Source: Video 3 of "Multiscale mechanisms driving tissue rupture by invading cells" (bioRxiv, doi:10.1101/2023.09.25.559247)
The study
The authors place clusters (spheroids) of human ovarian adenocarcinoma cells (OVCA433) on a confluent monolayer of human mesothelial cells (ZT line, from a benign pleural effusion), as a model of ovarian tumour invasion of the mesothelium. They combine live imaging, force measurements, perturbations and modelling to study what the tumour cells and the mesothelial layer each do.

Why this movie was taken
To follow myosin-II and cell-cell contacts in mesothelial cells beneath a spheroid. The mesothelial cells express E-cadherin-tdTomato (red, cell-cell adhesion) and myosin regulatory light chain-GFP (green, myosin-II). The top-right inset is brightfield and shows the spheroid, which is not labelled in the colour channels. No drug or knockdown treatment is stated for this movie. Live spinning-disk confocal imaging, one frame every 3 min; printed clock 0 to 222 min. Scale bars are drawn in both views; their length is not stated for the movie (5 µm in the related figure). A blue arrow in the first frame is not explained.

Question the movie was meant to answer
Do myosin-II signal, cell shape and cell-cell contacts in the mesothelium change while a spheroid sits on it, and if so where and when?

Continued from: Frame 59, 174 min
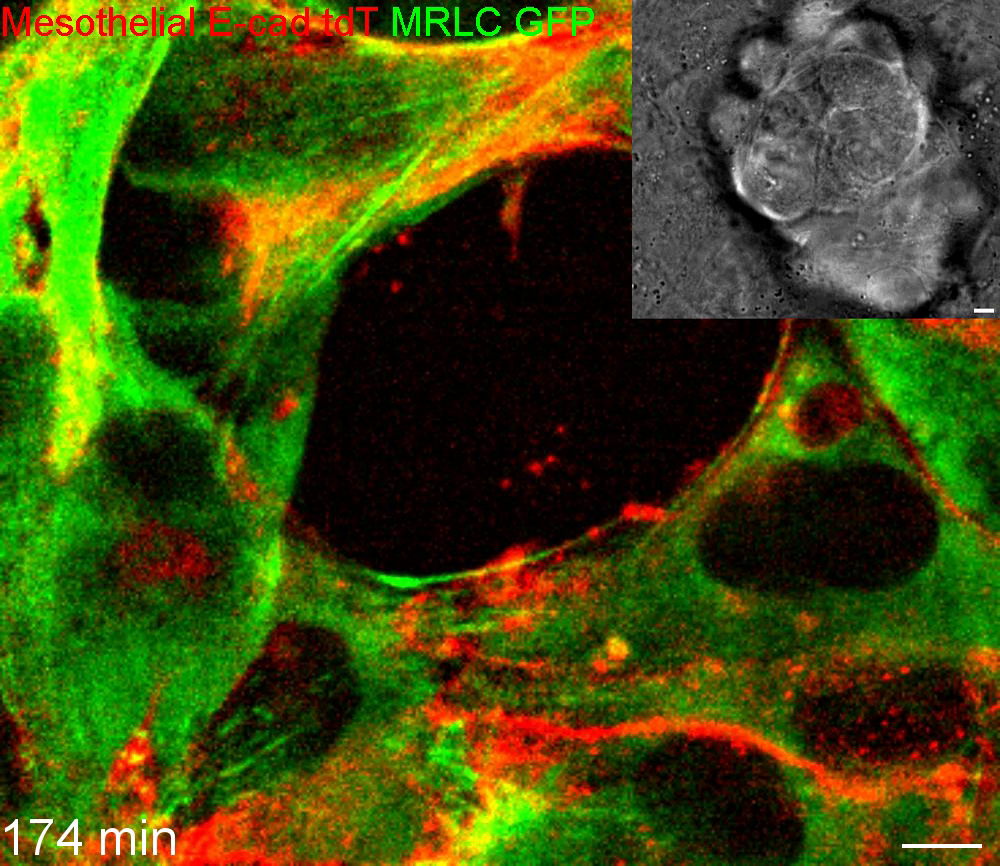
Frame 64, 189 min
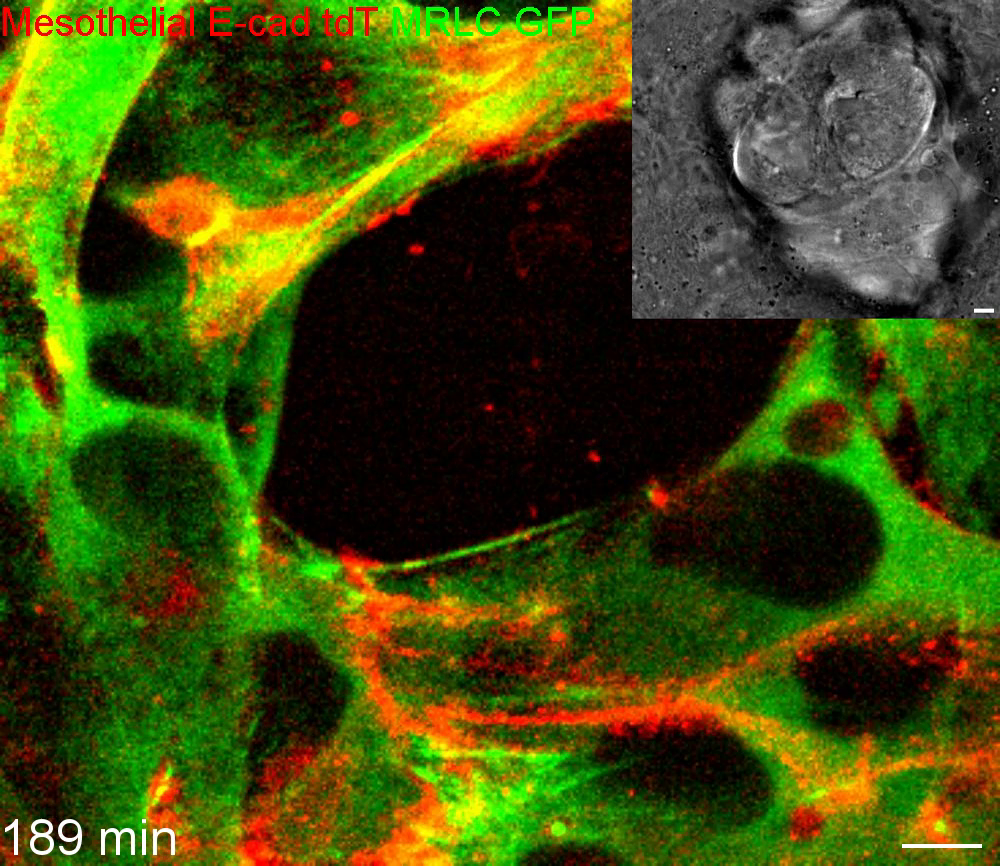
The opening beneath the spheroid keeps widening, mostly before 180 minutes, while the cells around it reorganise their load-bearing edges. Its upper rim retreats, and its right rim still moves against the layer's leftward drift. The nucleus just below the right rim moves the other way until its end nearly meets the opening, where the E-cadherin line fades. Such a thin, stretched margin fits unlabelled tumour cells pressing in or tension pulling the rim apart. The hanging strand shortens by 180 minutes, and from 183 faint E-cadherin flecks lie beside it within the opening, probably mesothelial membrane torn or left behind as the rim withdraws. The lower myosin-II cable straightens but still does not close the gap.

From 180 to 186 minutes, myosin sharpens into an arc around the left neighbour's nucleus, meeting the rim; a small dark pocket beside it may be thinned cytoplasm or a gap. Above, the E-cadherin wedge spreads over a nucleus and gains a myosin focus, suggesting overlap or a loaded junction.

Adhesion changes unevenly: patches below the opening join into branching borders, while a far-right border widens into a ragged slit by 189, probably a strained contact.

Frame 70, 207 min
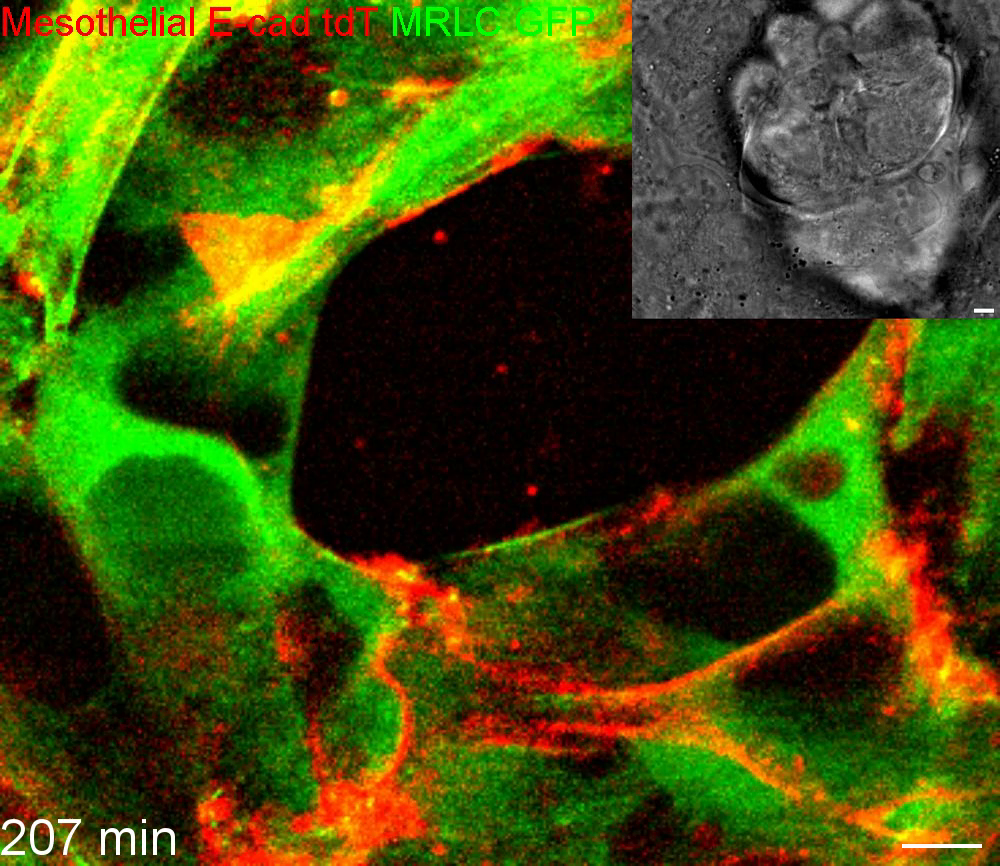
The mesothelial cell on the opening's right retracts its outer arm, in the same sequence of rapid shortening and crumpled E-cadherin seen at earlier failing contacts. The far-right slit noted at 189 minutes widens, with E-cadherin and myosin-II condensing at the arm's end by 198. By 204 the arm has drawn in and a broad, ragged E-cadherin band, probably folded membrane, lies outside it. Myosin in the arm is mostly diffuse and brightens as the arm narrows, so contraction is plausible but could be passive recoil or compression.

The opening reshapes more than it grows: its right rim moves outward while the left comes inward. Myosin thickens beneath the upper rim from 195 minutes, perhaps bracing it, yet no complete ring is visible.

On the left, the nucleus-like dark area and neighbouring pocket join above a thickening myosin arc, while the myosin-rich strap tapers to a narrow point, suggesting a contact under strain. Below the opening, a junction bows around a small compartment but stays continuous. In brightfield, the two rounded groups of focused spheroid cells that fill the opening come to share one smooth lower outline along its rim, suggesting that the tumour cells flatten together into the gap.

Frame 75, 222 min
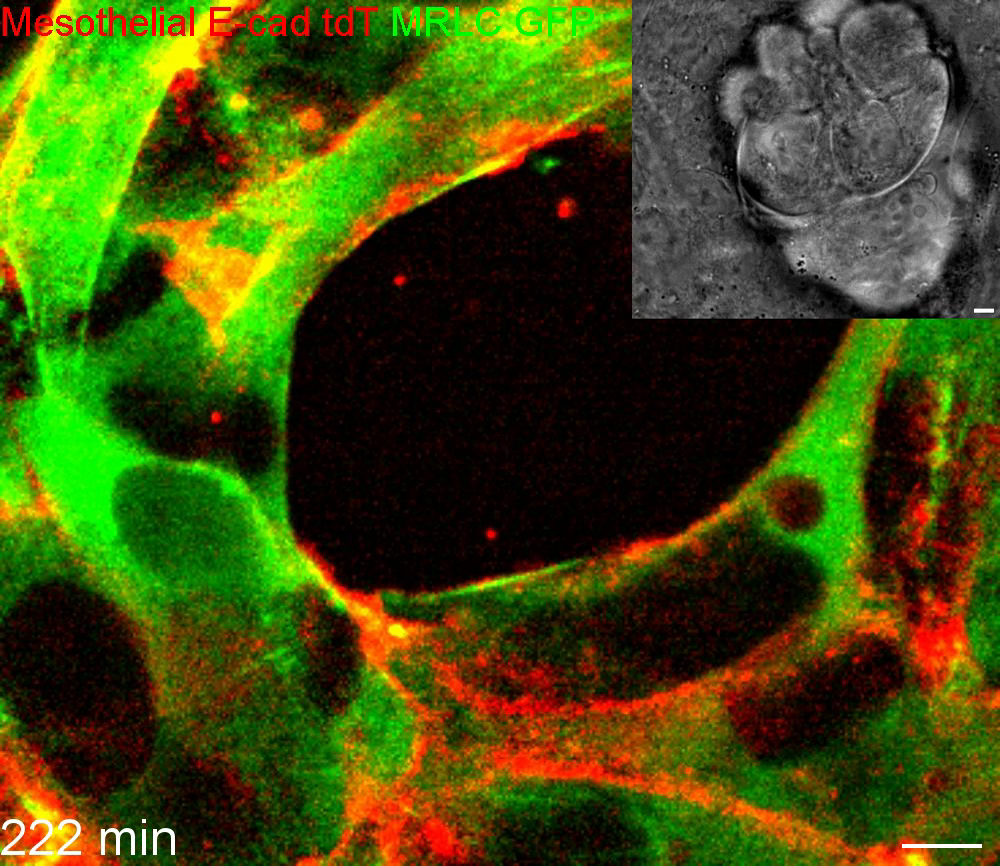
The opening beneath the spheroid enlarges to the end of filming, by about 15% in visible area and now mainly downward. Its lower rim advances with the nuclei below while the upper rim nearly stays put, and the visible margins become smooth. The thin myosin-II cable bows with that rim, and E-cadherin smooths along its right side, as expected of a stretched margin. In brightfield, the smooth outer edge of the focused spheroid cells follows this rim closely, so tumour cells probably fill the opening, though whether they push it open is not shown. Rim myosin is more widespread than before but uneven, and no ring closes the gap.

Some strained contacts hold. The narrow end of the myosin-rich strap broadens against the left neighbour from 213 minutes, and the bowed junction below the opening straightens into a line running to the rim, probably pulled taut. In the left neighbour, the myosin arc thins while signal spreads beside the nucleus. At the far right, the crumpled E-cadherin band gives way to strands beside dark gaps, so that contact is not clearly restored.

Overall, local myosin build-up repeatedly accompanied contraction and contact failure, but tumour pushing cannot be separated from mesothelial pulling here.

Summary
The mesothelium is a thin sheet in which myosin-II pulls on actin linked to cadherin contacts, so a contracting cell also loads its neighbours. The layer was continuous at 0 min. A triangular cell gathered myosin into cables while a small pocket opened beside one corner (6–9 min). That corner then collapsed by 12 min; the cell lost about a quarter of its area by 15 and narrowed to a band by 24. It left a thin zone of E-cadherin strands, pockets appeared there from 18 min, and one became an opening wider than a nucleus by 39. Other cells later showed local myosin build-up with rapid shortening and crumpled E-cadherin, notably at the lower left (57–60), the upper left (129–132) and, less clearly myosin-driven, the right (198–204). Several small gaps re-covered, but the hub contact below the opening failed, re-formed by 90 min and lost its cable by 144. The opening's visible area grew about sixfold from 39 to 222 min, in bouts: 54–75 min, fastest at 114–135 (about 50%), and more gradually after 150. From about 123 min focused spheroid cells filled its outline. Mesothelial contraction probably contributed to the first failure, but tumour pushing cannot be separated from it.

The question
Partly answered: all three change. Myosin-II concentrates locally and transiently at cell corners and borders, first in the triangular cell (0–24 min) and later in others. Cell shape changes with it, as abrupt corner collapse and narrowing. Contacts are strained first at the triangular cell's corner (6–9 min), are lost at the opening (18–39 min), gap briefly elsewhere, and stay continuous along many borders, some of which reorganise. In the first cell bright myosin doubles its coverage before the fast shortening (9–12 min), although total signal hardly rises; in later cells the order is less clear. The movie cannot show that the spheroid causes these changes, because it includes no spheroid-free period or control, only one cluster, and possible focal shifts.

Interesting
1. Tumour cells probably fill the opening. The inset shows the same field at smaller scale, and one fixed scaling places the opening's rim on the edge of sharply focused spheroid cells from about 129 to 222 min. In another mesothelial assay, spheroids of endometriosis and ovarian cancer cells pushed mesothelial cells apart, and spheroid cells dispersed into the gap (PMC12110144). Fairly confident of occupancy, but brightfield gives no depth and does not show who opened the gap; membrane-labelled tumour cells imaged in 3D would test it.

2. The rim carries uneven myosin-II, and the opening does not close. Rim myosin becomes more widespread by 222 min without forming a visible ring, though the inset hides the upper right. In other epithelia, actomyosin tension around a gap can close it even over a non-adherent surface (PMC4309897). Tumour cells may block closure, or the rim may be pulled outward. Confident that it stays open, unsure of the cause; laser cuts of the rim, with and without a tumour cell inside, would help.

3. The first contact did not simply snap. Between 12 and 24 min E-cadherin strands with little myosin spanned the vacated corner, and pockets opened within that zone. Stretched membrane bridges may hold load for a while before failing. Moderately confident of the pattern; weakening E-cadherin adhesion should shorten this stage if the strands bear load.

4. E-cadherin lines parts of the rim at 222 min, where no mesothelial neighbour is visible across it. It could bind tumour cadherin, or be leftover or overlapping membrane. Low confidence; label cadherin in the tumour cells, then block or delete it.

